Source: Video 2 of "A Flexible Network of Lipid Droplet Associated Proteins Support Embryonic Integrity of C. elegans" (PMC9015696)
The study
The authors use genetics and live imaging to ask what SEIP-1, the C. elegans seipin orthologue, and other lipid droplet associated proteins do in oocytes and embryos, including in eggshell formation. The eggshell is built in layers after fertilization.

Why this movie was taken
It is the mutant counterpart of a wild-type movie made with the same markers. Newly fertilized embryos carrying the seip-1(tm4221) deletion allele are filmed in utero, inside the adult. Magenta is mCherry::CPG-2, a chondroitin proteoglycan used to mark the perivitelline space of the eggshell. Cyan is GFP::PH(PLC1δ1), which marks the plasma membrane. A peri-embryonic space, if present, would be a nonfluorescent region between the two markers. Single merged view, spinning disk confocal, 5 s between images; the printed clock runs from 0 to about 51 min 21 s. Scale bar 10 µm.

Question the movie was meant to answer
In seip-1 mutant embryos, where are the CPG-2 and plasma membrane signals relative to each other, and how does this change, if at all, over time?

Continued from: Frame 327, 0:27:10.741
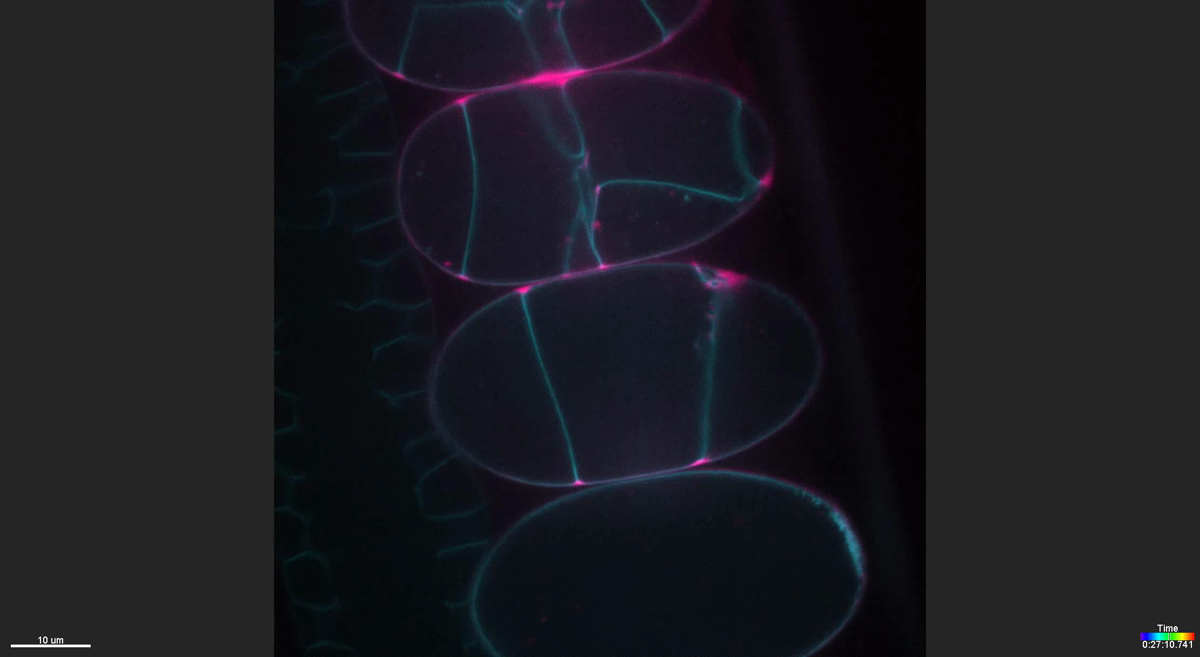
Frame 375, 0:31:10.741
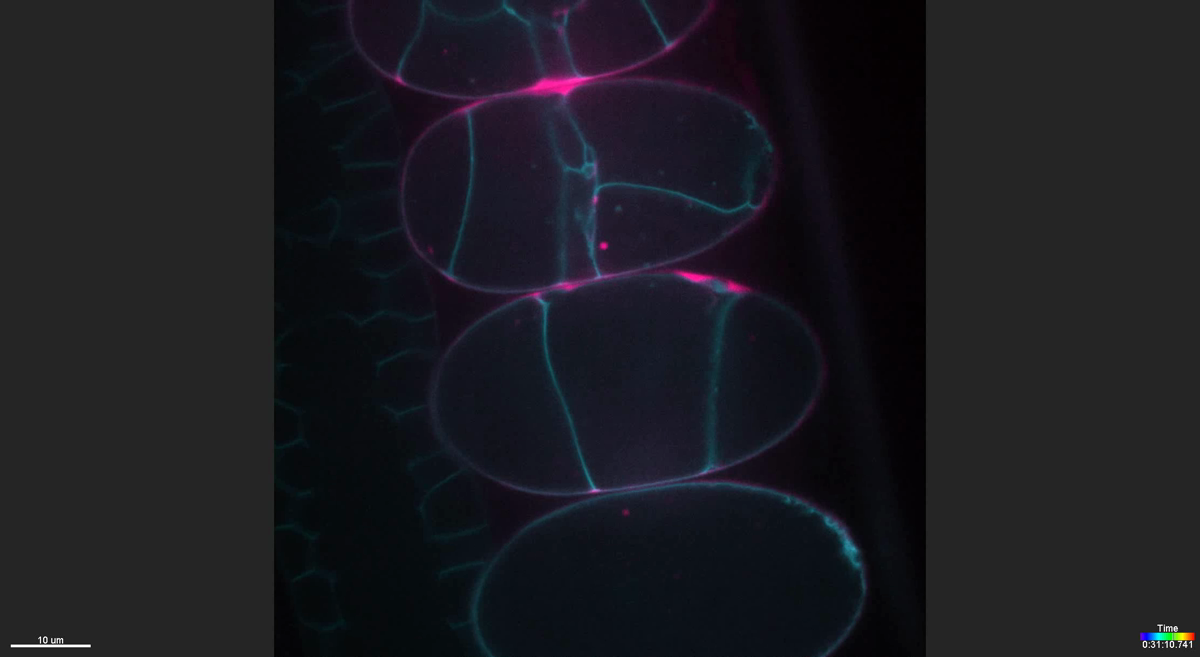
The middle embryo's new AB daughters press together and seal their contact. The small GFP::PH loops at its end facing the divided embryo compact, the CPG-2 puncta along the contact largely disappear, and the proteoglycan spreads from a wedge into a sheet along the flank, still without a resolvable dark gap. The presumed P1 pushes its partition about 2 µm toward the AB side, flattening the wedge there, perhaps as it elongates for mitosis. No furrow is visible about six minutes after AB cleaved; wild-type P1 usually follows within a few minutes, so it may be late or dividing out of plane.

In the divided embryo, the two infoldings become joined: by about 30–31 minutes membrane runs from the upper infolding through a small polygonal junction to the corner of the lower one, consistent with the central cell closing its furrow. The narrow strip beside it stays membrane-bounded, supporting a sliver of cell. A CPG-2 punctum inside the lower outer cell hovers beside the same contact, touching it and drifting off again. It was already inside that cell before the interval, so its origin is unseen; it could be internalized proteoglycan or an unsecreted granule. The outermost contact blurs and roughens, probably leaving focus.

The lowest embryo's rough patch breaks into discrete folds, still without a bright CPG-2 layer.

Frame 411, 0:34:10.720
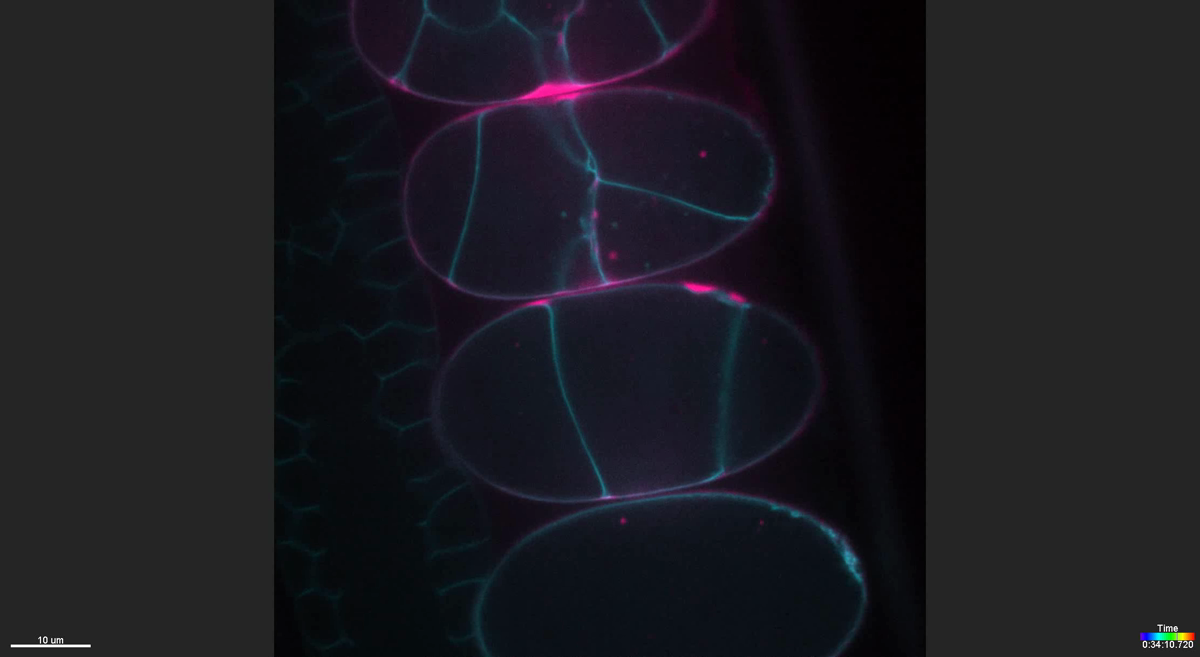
In the divided embryo, the central cell and its outer neighbours press together, closing the strip between them. The blurred GFP::PH membrane merges with the outer contact over its middle, leaving small wedges at both flanks, and the short cross-membrane shrinks into the junction. One continuous contact now runs from the upper flank through that junction to the lower flank, cutting the central cell off from the upper outer cell, whose cytoplasm had appeared continuous with it at 19:00. This is what completed cytokinesis would leave, although rotation and contact remodelling probably helped, since closure took over ten minutes in this plane. A faint CPG-2 haze develops in the lower wedge, so my "sliver of cell" may instead be a thin intercellular pocket; a tilted cell edge is also possible.

The contact between the outer cells straightens, as though the tension or pressure acting on it evens out. Another CPG-2 punctum appears inside the upper of these cells from about 32:40. It may be an endocytosed vesicle or a granule entering focus, since its origin is not visible.

The middle embryo keeps two partitions, and its CPG-2 patch near the AB daughters' contact breaks into clumps against the membrane without a resolvable dark gap. Presumed P1 still shows no furrow, about nine minutes after AB cleaved. The lowest embryo's folds partly flatten, leaving one compact patch, still without a bright CPG-2 layer.

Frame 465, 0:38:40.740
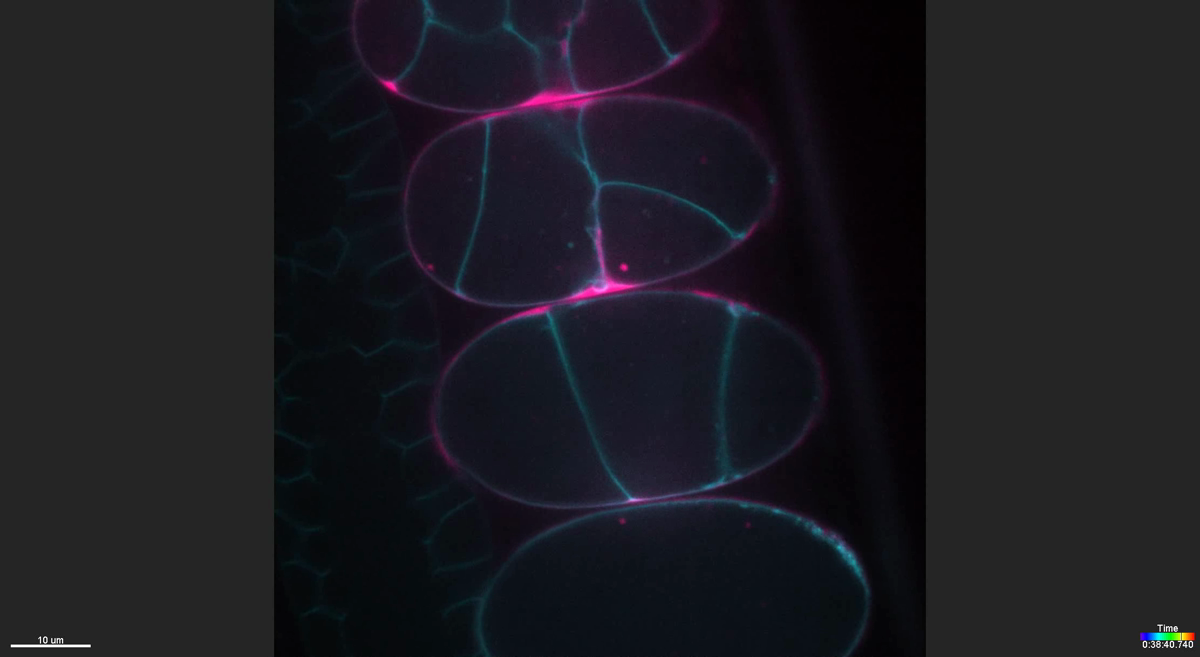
CPG-2 gathers where the divided embryo's central cell meets its lower outer neighbour. The blurred GFP::PH membrane there fades as the base opens, from about 36:25, into a bright wedge roughly 8 µm wide. CPG-2 also extends about 7 µm up the contact, supporting my "intercellular pocket" reading. Mobile proteoglycan probably flows in as the surfaces part, though focus may contribute. A small membrane loop, perhaps a fold or polar body, lies directly in the CPG-2, without a resolvable dark gap. Nearby, the CPG-2 punctum inside the lower outer cell brightens and persists. Late in the interval, that cell's contact with the upper outer cell bows toward the latter, perhaps through rounding before mitosis.

In the middle embryo, CPG-2 clumps thin into a sheet. Presumed P1's partition straightens as one end slides about 3 µm toward the AB side, but no furrow appears over 13 minutes after AB cleaved, making delay, arrest or out-of-plane division likely. The lowest embryo remains undivided, with cortical roughness but no bright CPG-2 layer.

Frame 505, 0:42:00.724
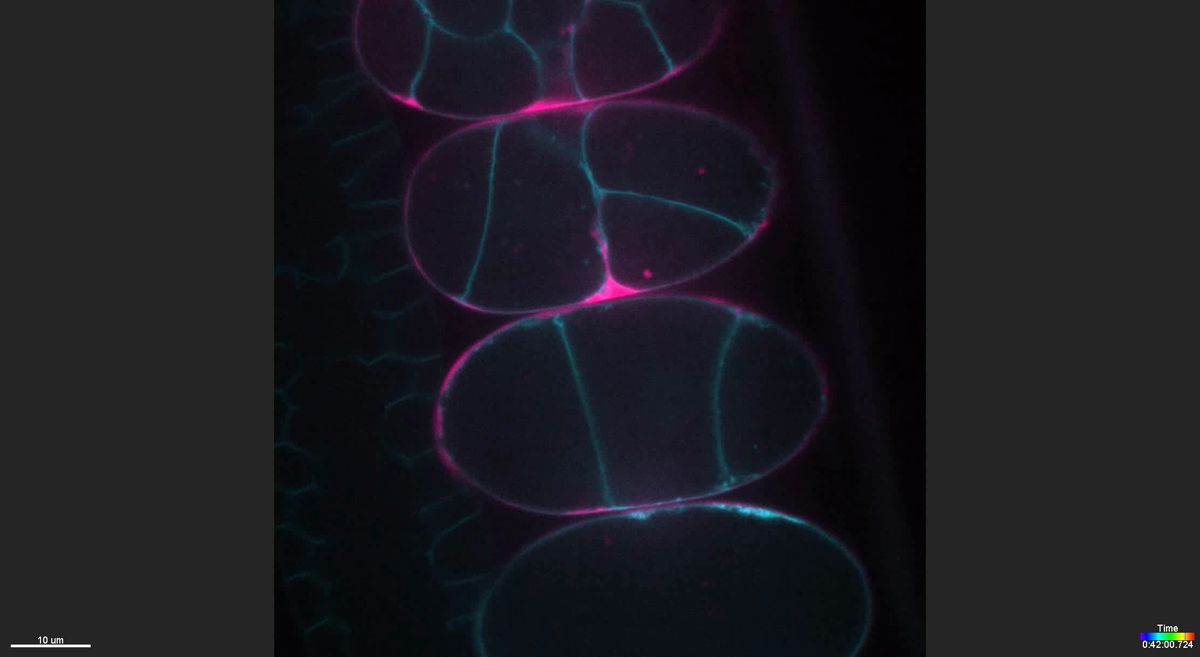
The lowest embryo's surface is now moving as well as folding. The GFP::PH-rich patch slides from its outer shoulder to the side facing the middle embryo, only about 2 µm up to 40:00 and then about 10 µm in the next two minutes, while its trailing region smooths. A second, smaller patch forms ahead of it beneath the middle embryo and hardly moves. Several separate folds travel in the same direction, which looks like cortical flow carrying folded membrane; in wild-type zygotes, actomyosin flow accompanies polarization, but rolling within the eggshell could also explain part of it. There is still no furrow or bright CPG-2 layer.

In the middle embryo, CPG-2 strengthens along presumed P1's germline-side surface, directly against slightly rough membrane. One end of its partition slides about 3 µm toward P1, while the AB daughters' contact bows toward the central cell, probably from shifting pressure. P1 remains uncleaved about 17 minutes after AB divided.

The divided embryo's lower CPG-2 wedge deepens into a triangle whose sides are cell membranes, and no resolvable dark gap opens. The membrane loop inside disappears late, perhaps leaving focus. The outer cells' contact flattens again, weakening my mitotic-rounding suggestion.

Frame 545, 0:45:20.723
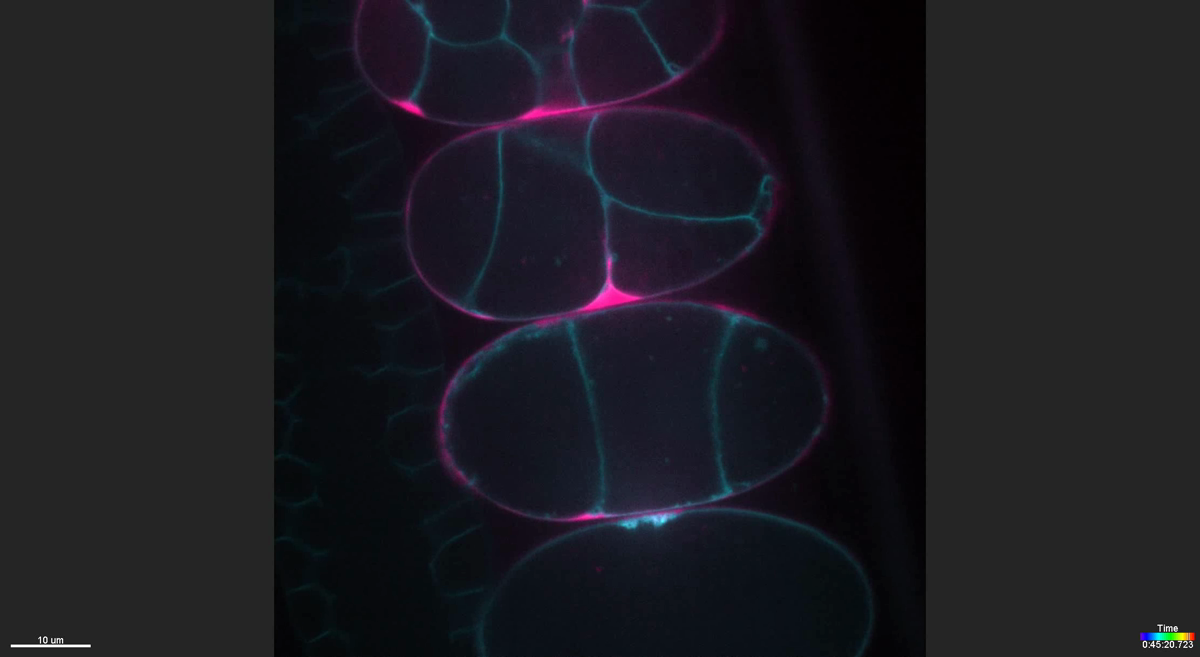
The lowest embryo's cortex is converging on one site. Its GFP::PH-rich band, roughly 22 µm long at 42:00, contracts to about 8 µm as its trailing part closes in while the leading edge barely advances. Rolling should carry both edges together, so this favours cortical flow gathering folded membrane, probably actomyosin-driven. There is still no furrow or bright CPG-2 layer.

In the middle embryo, the presumed P1's germline-side membrane crumples, and the formerly continuous CPG-2 strip there becomes patchy, still without a resolvable dark gap. P1 remains uncleaved about 20 minutes after AB divided. A small GFP::PH ring appears inside the outer AB daughter from about 44 minutes, possibly an internalized vesicle or polar body coming into focus.

In the divided embryo, CPG-2 condenses into a narrower spike at the tip of the lower wedge, as if the cells press together above it. The outer cells' contact shifts about 3 µm and forks around a small membrane-bounded pocket at the outer pole. CPG-2 lies just outside; this could be a fold or a cell edge entering focus.

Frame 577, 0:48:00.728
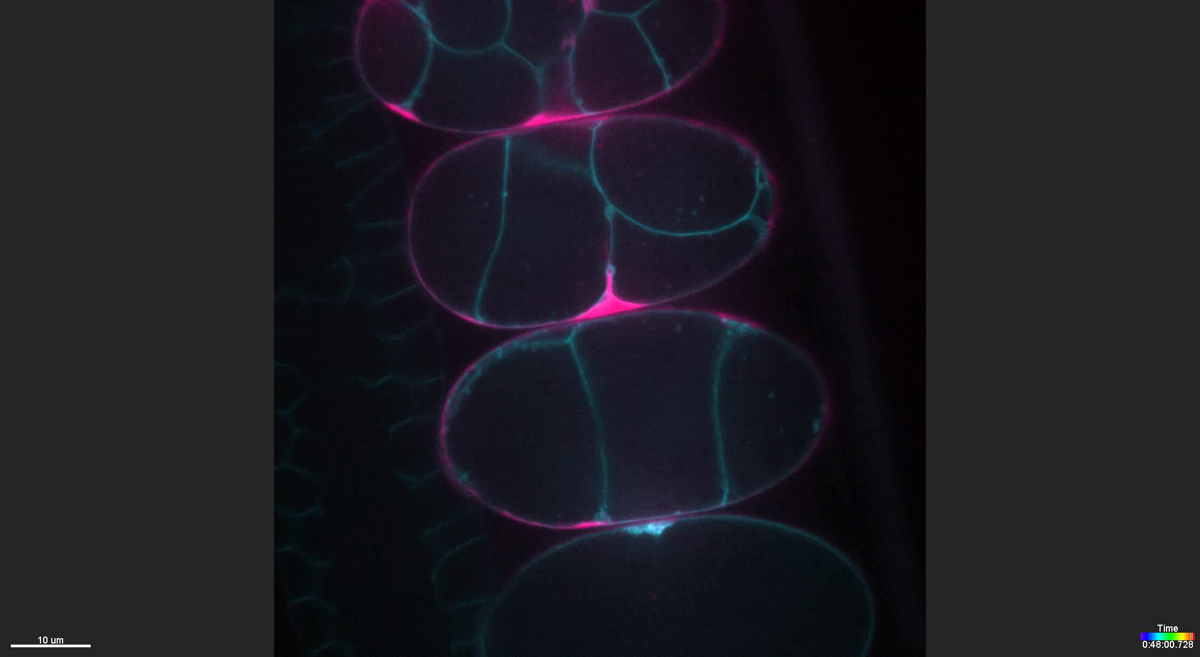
The upper outer cell of the divided embryo rounds up against its neighbour. Its contact with the lower outer cell sags from about 1 to 2.5 µm into that cell, as expected if cortical tension or pressure rises before mitosis. Without a chromosome marker, passive squeezing remains possible. The outer pocket still has a GFP::PH line against its CPG-2 side, so it is membrane-bounded, and a small GFP::PH loop at the tip of the CPG-2 spike lies directly against the proteoglycan.

In the middle embryo, presumed P1's germline-side shoulder shows two membranes. From about 46:20 an inner GFP::PH line runs for more than 10 µm, 1.5–2 µm inside the CPG-2 rim, while a fainter GFP::PH line stays with that rim. By 48:00 most of it has returned outward, and the separation remains as a narrow dim wedge where the inner line joins the partition. Because membrane lies on both sides of the dim strip, a neighbouring cell edge, a fold or an out-of-plane P1 daughter fits better than a fluid-filled peri-embryonic space, though local retraction is possible. The ring in the outer AB daughter disappears by about 46:20, probably leaving focus.

The lowest embryo's membrane patch compacts only slightly, so convergence has slowed, still without a furrow or bright CPG-2 layer.

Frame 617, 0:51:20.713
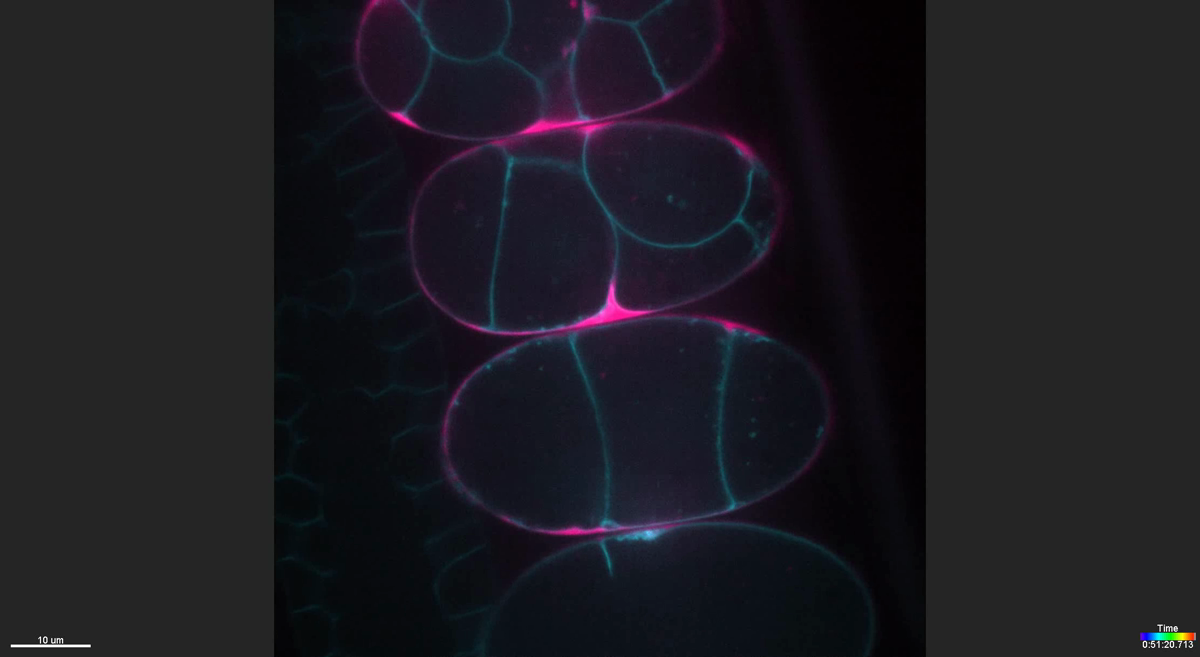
The lowest embryo begins to furrow. Beside its GFP::PH-rich patch, where cortex had been converging, a membrane nub appears at about 48:40 and lengthens to roughly 5 µm by 51:20, slower than the middle embryo's first cleavage. This could be one-sided cytokinesis or a pseudocleavage furrow, which in wild-type zygotes accompanies cortical flow and then regresses. The movie ends too early to tell, and no bright CPG-2 follows it inward.

In the middle embryo, the dim wedge beneath presumed P1's shoulder closes as its membrane returns to the surface in scattered puncta, arguing against a lasting peri-embryonic space. P1 remains uncleaved about 26 minutes after AB divided.

In the divided embryo, the upper outer cell rounds further without cleaving, its lower contact now sagging about 3.5 µm, and CPG-2 gathers at its outer shoulder and contact with the central cell. As it draws in from the outer pole, the outer pocket widens to about 4–5 µm. The GFP::PH line along the pocket's outer side is lost after 48:00, so by the end a dim region with little of either marker lies between the cell's membrane and the CPG-2 rim. This is the movie's best candidate for a local gap, although a neighbouring cell whose edge has left focus could look the same. A blurred band across the central cell's shoulder sharpens, probably a neighbouring cell edge. Elsewhere, CPG-2 still directly meets membrane.

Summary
In wild type, secreted CPG-2 is separated from the embryo by a permeability barrier and a fluid-filled peri-embryonic space. In these seip-1 mutants, development proceeds for at least several divisions while CPG-2 stays against most GFP::PH membrane. From the start, CPG-2 fills wedges between cells of the divided embryo. The middle embryo ruffles, furrows (about 3:25–4:50), and its presumed AB cell divides by about 25:10; CPG-2 collects at each furrow, then spreads as daughters press together. Presumed P1 shows no cleavage by 51:20. In the divided embryo, two CPG-2-bearing infoldings cross the central cell from about 16:10 and join by about 31 minutes, probably a slow or obliquely viewed cytokinesis. Proteoglycan then enters a neighbouring contact by 38:40 and narrows into a spike. Proteoglycan therefore appears mobile, occupying most of the space cell surfaces leave. The lowest embryo never shows a bright CPG-2 layer. Its GFP::PH-rich patch forms by 23:10, moves along the surface and contracts (about 39–45 min), probably through actomyosin flow, before a one-sided furrow begins beside it around 48:40.

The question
CPG-2 lies directly against the plasma membrane almost everywhere both are clear, and no continuous dark peri-embryonic space develops over 51 minutes. CPG-2's distribution changes, following furrows and cell contacts. The clearest frames are 0:00, 4:30 (furrow base and polar ring), 23:10, 38:40 and 51:20 (intercellular spike). Two local exceptions appear late: a strip 1.5–2 µm wide at presumed P1's shoulder (about 46–48 min), which has membrane on both sides and closes, and a dim pocket 4–5 µm wide at the divided embryo's outer pole, open at the end and possibly a real local gap or an out-of-focus cell. In the wild-type counterpart, CPG-2 sits mostly 0.5–1 µm outside the membrane and stays on the shell when cells furrow, leaving dark notches; here the typical offset is about 0.3 µm and the notches fill. The movie answers well for the divided and middle embryos, and only partly for the lowest, whose CPG-2 is too faint to place. It cannot exclude gaps below optical resolution.

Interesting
1. CPG-2 enters between cells (38:40, 51:20), and CPG-2 puncta lie inside them. Dye does penetrate embryos carrying another seip-1 mutation [PMC11051982], so without a barrier proteoglycan may reach blastomeres and be endocytosed. I am confident of the intercellular CPG-2, much less so of uptake: puncta are present from the first frame, none is seen to form at a membrane, and they could be unsecreted granules. Test with an endocytic marker, blocked endocytosis and a permeability dye.

2. The middle embryo shows three cells in a row, with presumed P1 uncleaved about 26 minutes after AB divided. In the wild-type counterpart, P1 furrows within about 2–3 minutes of AB. Lost separation might disturb division timing or cell arrangement. Confidence is low: viewing angle, misassigned identity, out-of-plane division or imaging stress could explain it. Test with z-stacks, histone and PAR markers.

3. The lowest embryo gathers folded membrane and furrows without a bright CPG-2 layer. It has no cortical puncta at the start, so it had probably secreted already; the youngest wild-type embryo is also faint after its puncta vanish, so reduced secretion is not shown. The folds may be excess membrane carried by flow. I am fairly sure of the convergence, unsure of its cause. Film from ovulation with cortical granule and myosin markers, quantifying CPG-2.

